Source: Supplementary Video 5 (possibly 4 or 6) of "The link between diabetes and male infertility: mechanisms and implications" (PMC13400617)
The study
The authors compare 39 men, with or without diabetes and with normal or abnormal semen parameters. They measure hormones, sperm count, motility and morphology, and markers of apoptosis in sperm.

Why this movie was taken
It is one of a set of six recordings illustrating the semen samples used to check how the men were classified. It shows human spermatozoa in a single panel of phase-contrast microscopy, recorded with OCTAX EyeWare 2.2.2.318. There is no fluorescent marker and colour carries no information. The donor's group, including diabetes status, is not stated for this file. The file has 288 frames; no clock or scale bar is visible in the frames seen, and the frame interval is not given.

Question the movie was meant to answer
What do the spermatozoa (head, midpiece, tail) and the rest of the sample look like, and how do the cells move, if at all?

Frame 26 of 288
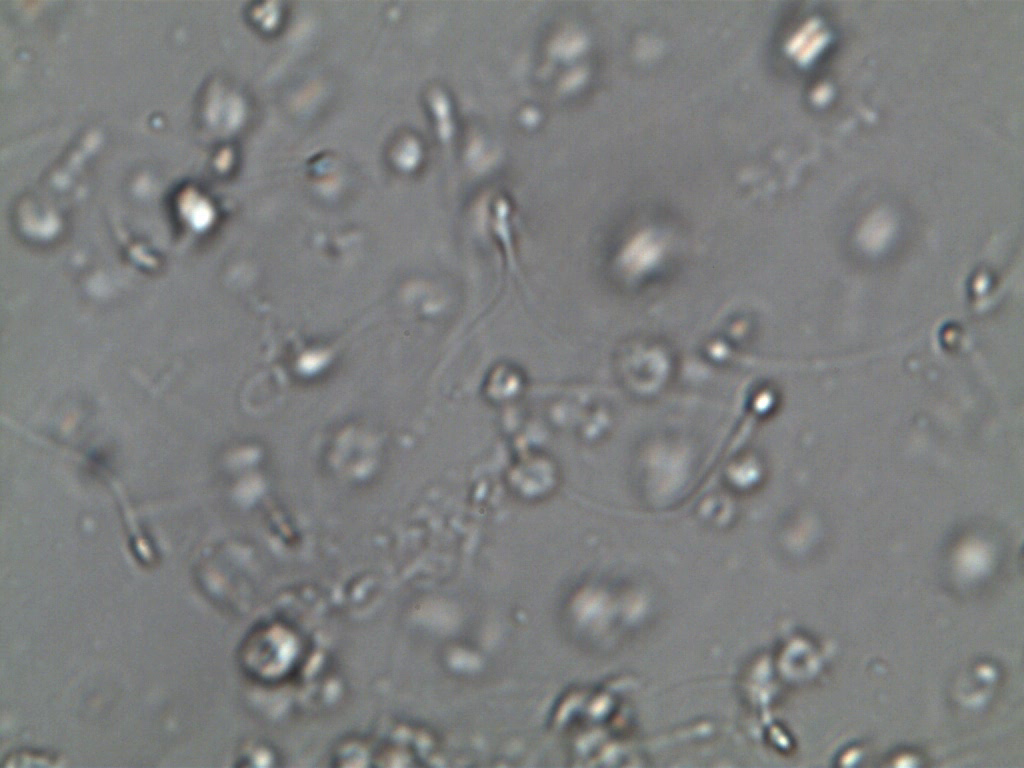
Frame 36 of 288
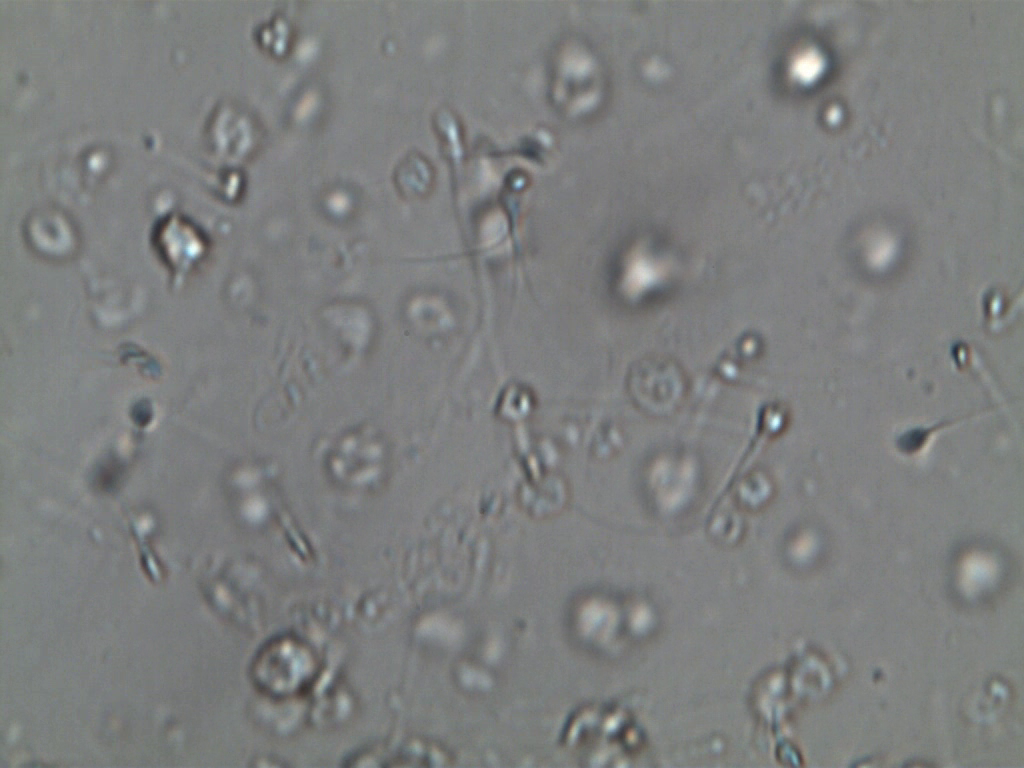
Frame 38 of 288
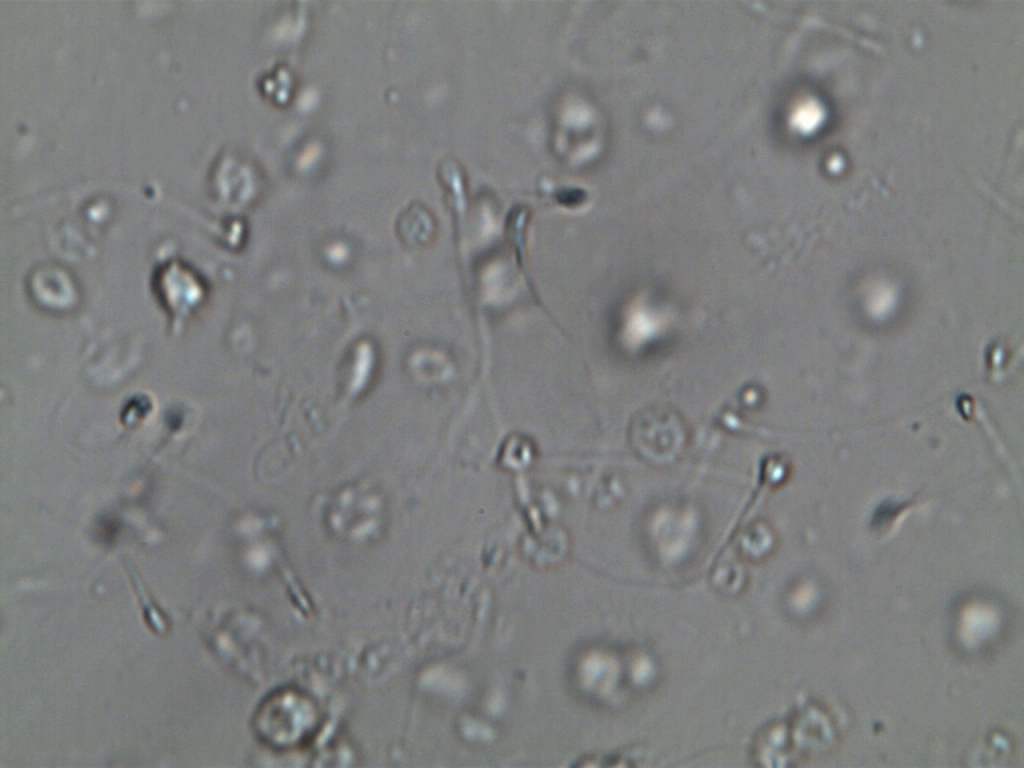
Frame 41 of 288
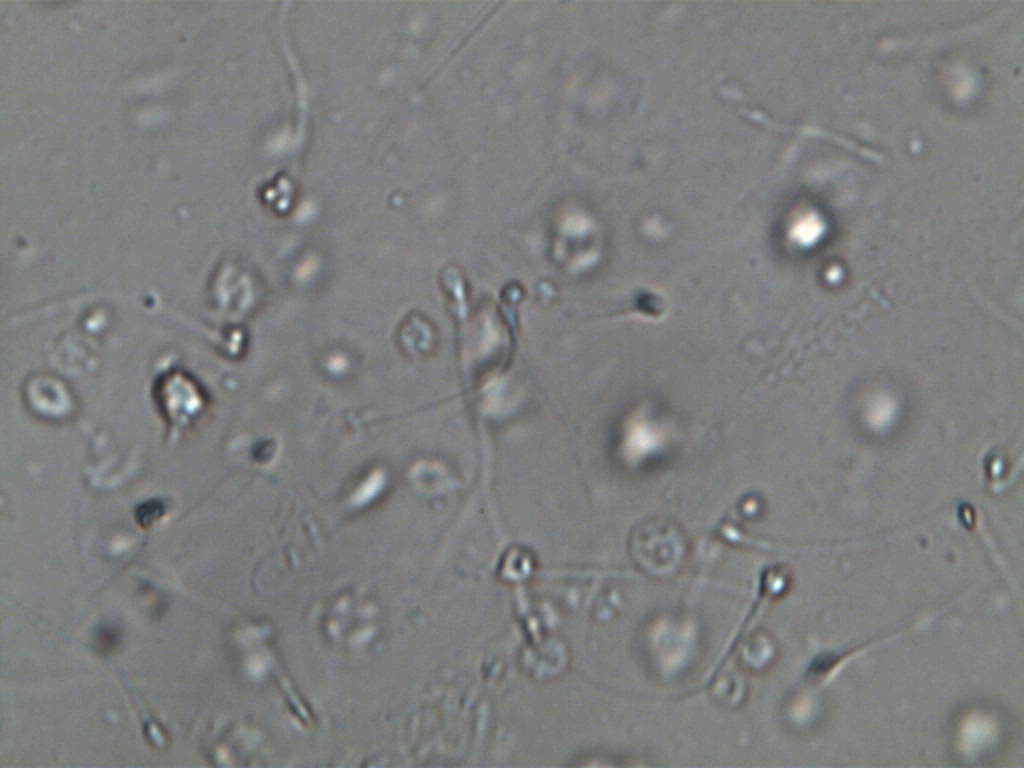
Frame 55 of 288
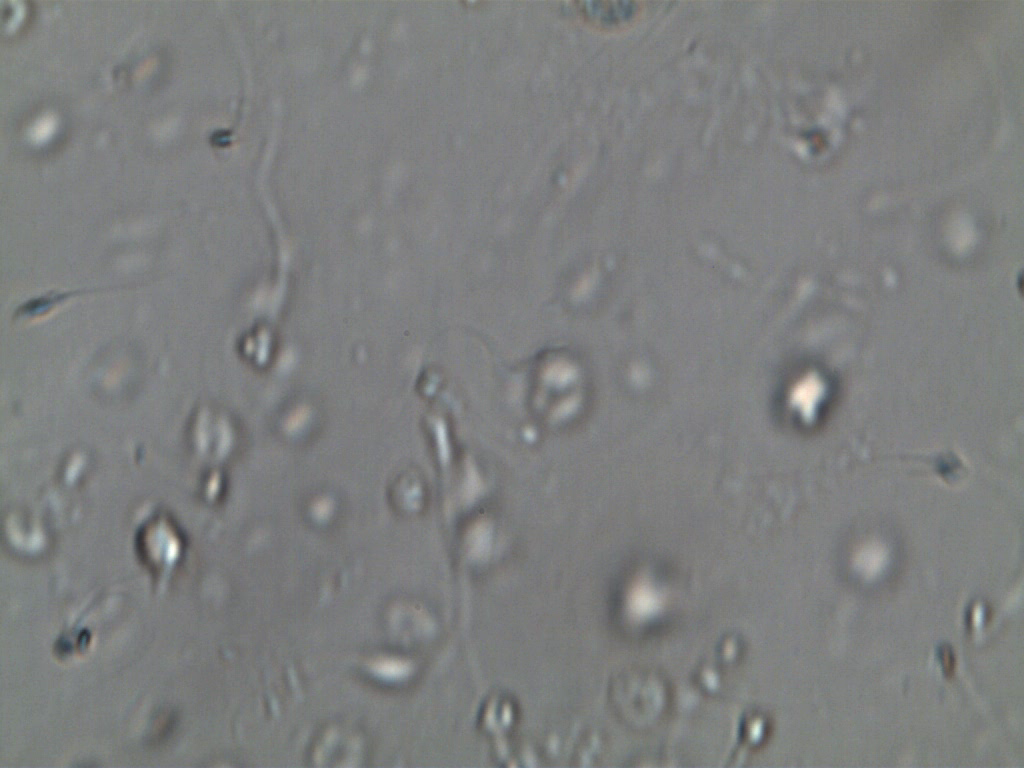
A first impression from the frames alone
A swimming sperm with at least two flagella leaving one forked neck. Seen: two sharp tail lines with different curves leave a V-shaped neck in well-separated stretches (about 25-36, 83-115, 245-247, 260-275), and the unit keeps moving past stationary neighbours. It advances at roughly a quarter to a fifth of the fastest cell's pace in frames 104-140. Known: multiflagellate human sperm are usually recorded in fixed, stained smears, so a long live record of one swimming is useful. Inference: duplicated centrioles and axonemes after failed germ-cell separation, or two joined sperm. Identity across frames 210-220 is only probable.

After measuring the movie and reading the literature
One swimming human sperm with several tails
One living human sperm, kept in view through most of the movie, swims slowly with at least two and probably three tails leaving one thick neck, which matches the triple-tail defect the authors report for their video 5.

What could not be tested comes first. The movie has no DNA, tubulin or centriole stain, no clock and no scale bar, so cause, ploidy, fusion and physical speed are out of reach. Everything below concerns one cell in one of six movies.

The first reader saw one slow sperm with at least two flagella leaving a forked neck. At full resolution that is right. Away from neighbours, three thin lines leave the neck in 6 of 25 inspected frames between 80 and 108 (84, 88, 94, 99, 100, 108). Two splayed tails appear in many more, again at 245-247 and 258-279, and at least two at frames 19-36. At least two tails is firm; three is probable.

The obvious artefacts do not explain it. No frames are repeated. The head stays single and sharp while the tails fork, and a motile single-tailed neighbour shows one line. Stationary neighbours cannot be the source, since the lines move with the head. In frames 156-200 neighbouring tails do converge on the cell, and that stretch should not be used. A line count gave three or more lines in 42 of 72 arcs behind this cell, 5 of 72 on empty background and 2 of 16 behind single-tailed sperm in another movie. It does not separate two tails from three, because background adds about one false line.

The cell advances. Corrected for drift, it moves about 3 px per frame in frames 83-100 and roughly 9 in frames 120-135; one fast neighbour covers about 35. The reader's "quarter to a fifth" fits only the later stretch. The stage keeps this cell in view, so it is probably the intended subject (inference). Identity across frames 209-216 is probable.

A multiflagellate sperm is the best reading. Two fused sperm remain possible, since a second lobe lies behind the head. Duplicated centrioles or failed germ-cell separation are untested ideas.

The finding is not new. The paper states that triple tail abnormalities were observed in supplementary video 5, and this file is the fifth of six videos. Fig. 2, the only figure with sperm micrographs, does not mark such a cell. Multi-tailed human sperm, including 1 to 3 flagella per cell, are reviewed in PMC4939046 and occur with AURKC mutation in PMC10494959. What is left is a rough relative speed for one cell. I found no tracked single example in five searches. No sister movie, sparsely sampled, showed a second case (0 of 5).

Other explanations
1. Two or three sperm joined at head or neck (about 15 %). For: a second lobe lies behind the head, and no DNA stain exists. Against: the unit stays in line as one body through most frames and the lobe looks like a cytoplasmic droplet. The deciding test (DNA stain) cannot be run. 
2. A neighbour's tail crossing (about 2 %). For: neighbours' tails do converge on the cell in frames 156-200. Against: in frames 80-108 and 258-279 the lines leave the neck in open field and move with the cell. 
3. Frame blending or double exposure of one beating tail (about 1 %). For: fast swimmers smear in this file. Against: this head is single and sharp while the tails fork, in well-separated stretches; a motile single-tailed cell in frames 258-262 shows one line (by eye).

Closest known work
Nearest opened: PMC13400617 (source; passages opened): names triple tail abnormality in this video; same observation, no kinematics. 
PMC4939046 (passages opened): review of large-headed, multi-flagellate human sperm, including a man with 1 to 3 flagella per sperm and samples with partial motility; cites multi-tailed human sperm from 1977 and 1983. Same kind of cell; differs in giving sample-level motility and not one tracked cell. 
PMC10494959 (passages opened): AURKC case with multi-headed and multi-flagellated sperm; same anatomy, but a whole-sample genetic syndrome; 20 % progressive motility in its text, 50 % in its table. 
PMC12901780 (passages opened): sperm neck review, nothing found on multiple tails. 
PMC6439091 (abstract only): AURKC macrozoospermia. 
Left as new: only the rough relative speed and the non-bundled tail shapes of one cell.

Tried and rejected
Whole-frame phase correlation for drift was unreliable; replaced by tracking stationary objects. One 'round' object track in frames 115-135 jumped and was discarded. Wide arcs (±55 degrees) gave 4.3 lines per arc for the cell and 1.5 for empty background because they caught neighbours; narrowed to ±35 degrees, which still leaves about one false line per arc. Beat frequency and phase between tails were not attempted: frame interval unknown and tails leave focus.

